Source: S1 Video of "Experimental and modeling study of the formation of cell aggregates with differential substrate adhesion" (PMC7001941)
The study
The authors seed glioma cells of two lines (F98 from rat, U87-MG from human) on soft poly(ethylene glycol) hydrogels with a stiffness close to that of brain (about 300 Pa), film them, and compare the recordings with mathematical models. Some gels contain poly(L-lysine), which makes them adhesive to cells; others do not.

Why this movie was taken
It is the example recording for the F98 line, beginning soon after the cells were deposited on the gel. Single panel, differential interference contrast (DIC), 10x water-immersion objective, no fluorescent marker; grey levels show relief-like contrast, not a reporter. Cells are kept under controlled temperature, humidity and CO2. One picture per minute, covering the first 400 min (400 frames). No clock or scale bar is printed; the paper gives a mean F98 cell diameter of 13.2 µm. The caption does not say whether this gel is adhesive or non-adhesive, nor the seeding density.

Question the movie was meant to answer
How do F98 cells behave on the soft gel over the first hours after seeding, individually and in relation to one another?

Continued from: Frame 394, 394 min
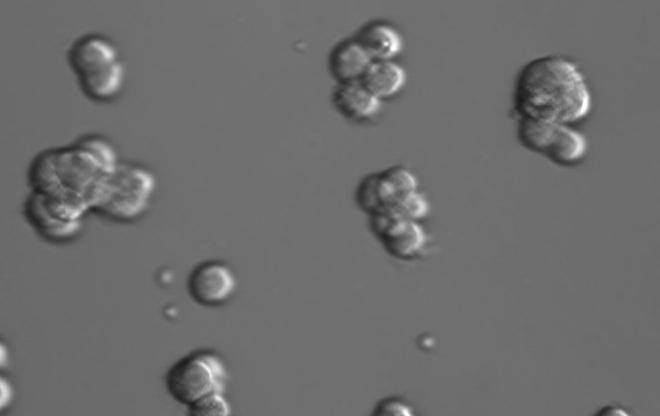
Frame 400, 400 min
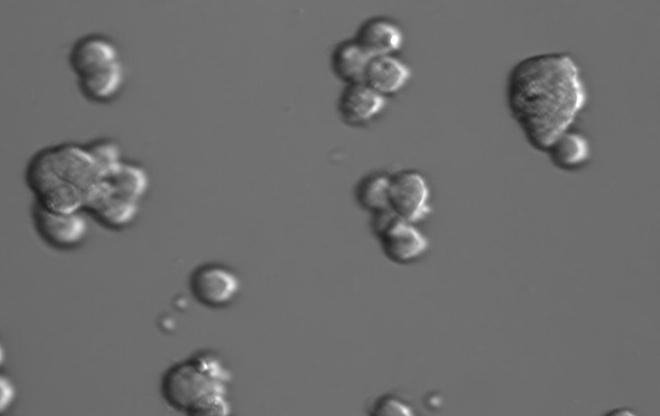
The fused F98 aggregate at upper right now draws in one of its two tail cells. The border between them fades from about 396 min, and by 399 to 400 the cell forms the tip of a smooth wedge, with only the last cell still bulging separately. Cell-cell adhesion enlarging the contact under cortical tension would explain this, and it ends the resistance to absorption I noted at 374 min. The cell is probably flattened or stacked against its neighbours, not fused with them.

The former ring nests again, its top cell rolling onto the right-hand one by 395 to 396, while the lowest cell's fine processes disappear by about 399. In the left group, the outer lobe folds back toward the mass, so its narrowed junction was not a prelude to breakup. The lower-left mass becomes ragged at 400.

The upper four stay linked, and the single remains rounded. The recording thus ends with fluid, cohesive aggregates and no clear spreading, built by capture, merger and two clear divisions.

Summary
F98 cells on the soft gel behave as weakly anchored, cohesive spheres. Cell-cell adhesion, perhaps cadherin-based, probably holds neighbours, while fluctuating cortical actomyosin tension rolls them around one another. Rounded singles, pairs and small groups (0 min) formed chains by close-range capture: the trio took in its neighbour by 10 min, the upper cluster joined the central pair by 24 to 32 min, and the right-hand pair closed at 47. The left string closed into a seven-cell cluster by 84 to 87 min. Contacts then slid like hinges, so aggregates cycled between stacked and open forms. The upper group looked like two bodies at 201 min but still had four cells at 394. One cell divided in the central chain at 137 to 142 min and another in the right-hand pair at 164 to 168. The chain also split in two near 134 min. The upper-right mass reached the trio by 285 min, overlapped it from 337, and had absorbed all but one visible tail cell by 400. Separate bodies in the field fell from about 19 to 9 or 10. No cell clearly spread.

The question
The movie answers the question partly. Individually, F98 cells stay rounded, switch between smooth and fringed surfaces, and mostly move little; the left single is within about half a diameter of its starting place at 118, 201, 293 and 394 min. At most they put out fine processes or brief points, as the far-right single did at 105 and 112 min. Together, they gather, hold on and rearrange: compare 0 with 118 min for capture, 201 with 293 for reopening, and 293 with 400 for merger. Cohesion therefore outweighs grip on the gel, though the 134 min split shows it is not absolute. The movie cannot show whether cells seek each other or meet by chance and drift: a thin process linked two neighbours at 159 min without capture. Nor can it show the effect of gel adhesiveness, because the gel type is unstated. Stacking and cells crossing the field's edges make counts unreliable, and softer focus late on hides fine surface detail.

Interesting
1. Two cells divided while rounded and touching neighbours (137 to 142 and 164 to 168 min), and their daughters stayed in the group. Division may need neither spreading nor firm grip on the gel. I am confident of both, though overlap partly hides the second; a third, in the left group at 276 to 284 min, is only possible. Histone and membrane reporters could compare division rates in singles and aggregates.

2. A cell in the right-hand pair probably engulfed a dead-cell remnant: a curved body beside it moved inside its outline at 56 to 57 min and became a round inclusion that faded by 80. A remnant lying on top is not excluded. Membrane dye with confocal stacks and a pH-sensitive label on debris would decide.

3. Surface fringing switches on and off within minutes, cell by cell, with or without contact. It may reflect autonomous cortical cycles that help cells probe or roll. The reversibility is clear; the function is a guess. LifeAct and membrane imaging could separate blebs from microvilli, and blebbistatin or Arp2/3 inhibition could test whether rearrangement depends on them.

4. The upper-right mass turned from lobed (293 min) to smooth-edged while taking in trio cells, resembling liquid-like coalescence. The merger is fairly certain, but mixing and the cause of the earlier approach are not. Differently labelled cells imaged by confocal microscopy, with N-cadherin blockade and tracer beads for flow, would test these.

